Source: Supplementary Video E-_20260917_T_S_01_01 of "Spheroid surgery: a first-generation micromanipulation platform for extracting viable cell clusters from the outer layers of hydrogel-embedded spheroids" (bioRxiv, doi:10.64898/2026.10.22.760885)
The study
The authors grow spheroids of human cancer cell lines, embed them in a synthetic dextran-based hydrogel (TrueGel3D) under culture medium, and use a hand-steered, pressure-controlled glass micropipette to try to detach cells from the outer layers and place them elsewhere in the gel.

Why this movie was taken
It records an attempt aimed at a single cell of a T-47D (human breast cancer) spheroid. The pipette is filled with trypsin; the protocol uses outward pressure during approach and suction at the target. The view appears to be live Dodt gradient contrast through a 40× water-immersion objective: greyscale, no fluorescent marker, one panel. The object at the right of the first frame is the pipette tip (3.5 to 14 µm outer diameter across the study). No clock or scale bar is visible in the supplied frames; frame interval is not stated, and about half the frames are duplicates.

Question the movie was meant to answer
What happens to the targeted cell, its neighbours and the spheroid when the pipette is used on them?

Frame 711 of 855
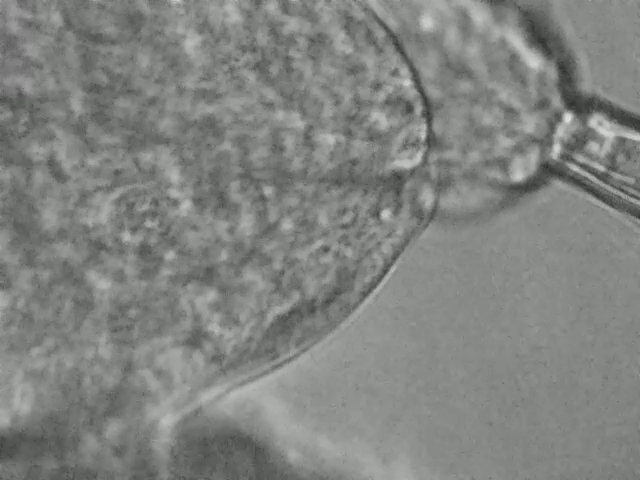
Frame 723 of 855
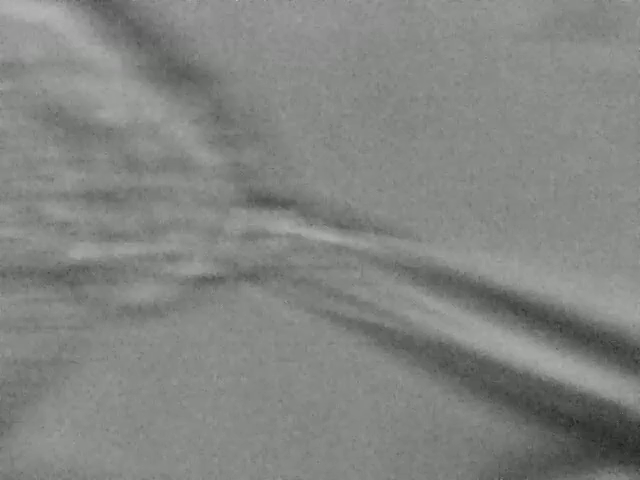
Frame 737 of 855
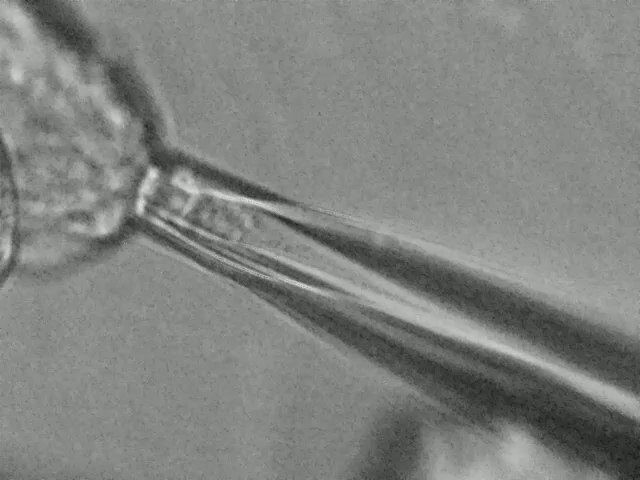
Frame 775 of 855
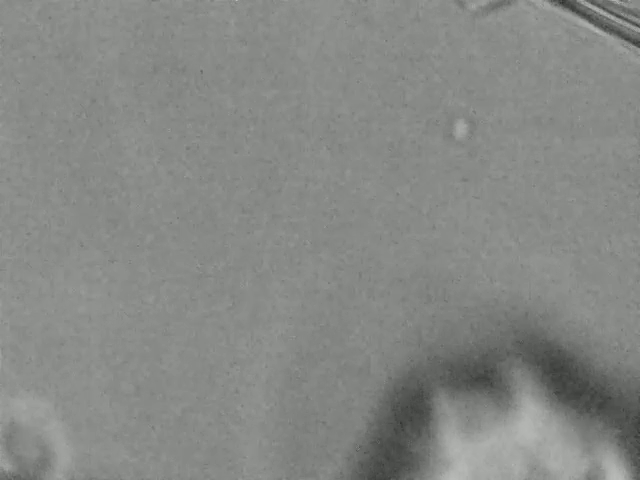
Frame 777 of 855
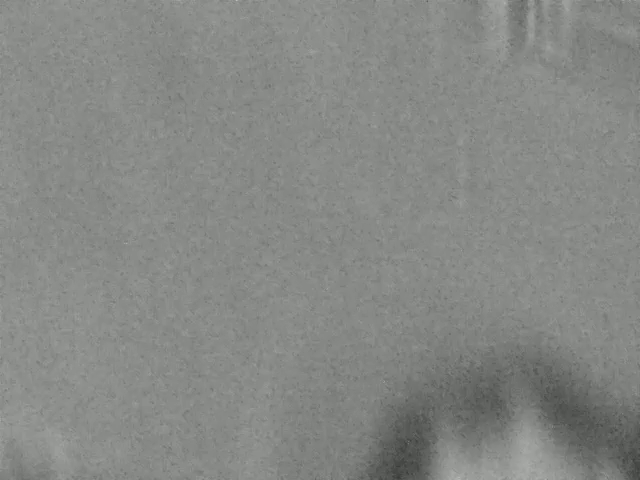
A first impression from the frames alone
Whole spheroid is towed several mouth-widths, then snaps back within two frames when the grip fails. Seen: at 757 the spheroid tapers into the mouth while the second mass stays in place. By 775 the spheroid is out of view and the mass is almost unmoved. My notes put the tow at four to five mouth-widths and the return at 759-761. Established: tight epithelial aggregates share load through junctions linked to actin. Inference: one small grip outlasted the anchorage of the whole aggregate, and something stored elastic energy (gel, tissue or a tether). For this line, tissue cohesion and anchorage may limit single-cell picking more than suction strength does.

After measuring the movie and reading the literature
Pulling one cell dragged a whole spheroid side
In one movie, a pipette pulling a single cell dragged the visible side of a breast-cancer spheroid about 50 micrometres, and that side sprang out of view within two frames when the cell tore free, so the pipette's grip did not fail.

Removing one cell from a compact epithelial aggregate means loading it until its contacts break. This movie shows, in one event, how far that load can travel. Force, gel strain and true frame time could not be tested, so cause stays inferred.

Between frames 749 and 759 the pipette mouth moves about 276 px (62 um) relative to a second, out-of-focus mass that shifts by no more than 10 px (pixel size). A notch on the spheroid follows by about 232 px (52 um), while notch-to-mouth distance grows only from about 118 to 155 px. The visible side of the spheroid is therefore mostly carried along, not just stretched. A true pan at 733-737 moves tip and mass together, so the tow is not a stage move. The rest of the spheroid is out of view.

By 761 the spheroid has left the field: texture on the left falls from 0.85 to 0.09 of the area while the mass moves 7 px. The notch went at least 70 um in one step of two file frames. A return only to its 741-747 position would still be visible, so displacement had begun earlier.

The first reading has one clear error. The grip held: a cell hangs on the mouth from 761, and the log counts one extracted cell. What broke was the link between cell and spheroid. The fast return also implies that elastic restraint persisted.

The counts are small. A measured tow and one-step return is 1 event in 1 of 6 movies. One other T-47D movie shows a clear retraction of 31 um on rupture; a second shows 35 um, but with a thread intact and the tip moving back as well. Both mostly form cones. Three movies show no comparable tow, including a second cell of the same specimen. That cell was also DRAQ7-positive at once, so towing is not needed for damage, and a general limit set by cohesion is not established.

Which element stored the strain is open. Little stretch near the mouth suggests gel or the unseen body of the spheroid. Against nearby gel, the one small particle there did not spring back at 761, though it may have been attached to the pipette.

The preprint reports whole-spheroid displacement for spheroids under 50-70 um and harder picking in T-47D, but no tow or recoil in large ones; Figure 1 draws a stationary parent. Fast elastic retraction of spheroid tissue is known (PMC10045894). What remains new is one measured case, useful to the method and modest as biology.

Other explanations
(1) Stage pan: rejected, ~3%; the mass stays within 10 px while the notch crosses ~232 px, and a real pan moves both. (2) Refocus or parallax, since the mass lies in another plane: ~4%; a focus step would change the mass, whose match stays at 0.995 or above, and would not give 50 um of lateral motion. (3) Grip failure: ~3%; a cell stays on the mouth and is logged as extracted. (4) Edited cut at 759/761, making the return look faster: ~10%; near-continuity of mass, particle and tip speaks against it, but there is no clock. (5) Spheroid loose in a cavity or tunnel: ~20% as a contributor; explains easy translation but not a fast return unless it is tied elsewhere. A faint arc at 823 is unidentified. (6) Operator or outward jet pushed the spheroid back: ~5%; the tip moved on in the pulling direction and still carried the cell.

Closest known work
Nearest, opened: the source preprint itself. Same: detaching material can displace a whole embedded spheroid. Differs: stated for spheroids below 50-70 um, without measurement or recoil. Nearest outside paper, opened in part: PMC10045894. Same: spheroids respond elastically then viscously to pipette-type suction, and aspirated tongues retract fast and mainly elastically on release (tens of seconds on the chip). Differs: spheroid held in a pocket, no gel, no cell torn off, no translation. Abstracts only, not opened: PMC8694416 (cell-cell separation and tissue stretching with cadherin variants; no embedded spheroid), PMC6481720 (suspended doublets loaded through one cell), PMC5304230 (melanoma adhesion force and spheroid escape), PMC10189430 (spheroids in viscoelastic gels; migration and fusion). What is left as new: one measured tow-and-return of a large gel-embedded spheroid through a single gripped cell. Six searches gave no such report, but cover only openly licensed titles and abstracts, and a check returned only off-topic engineering papers.

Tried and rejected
Stage pan: tested against the mass with the 733-737 pan as positive control; rejected. Particle as gel marker: drifts ~32 px with the tow, does not spring back at 761, later follows the pipette; this speaks against recoil of gel near the tip or shows that the particle is attached, and matches before 753 are too weak to use. Towing as the cause of cell death: the second singlet was also DRAQ7-positive at 0 h without visible tow. E_20260904_T_D_01_02 as a clean repeat: downgraded, because the thread was intact and the tip moved back too. Rate of recoil: not claimed, frame time unknown. Rest position and earlier tow: not recoverable; the view was panned and mass matches at 725-727 are poor (0.46-0.51). Mass sharpness was judged by match score and eye, not by a separate focus measure.

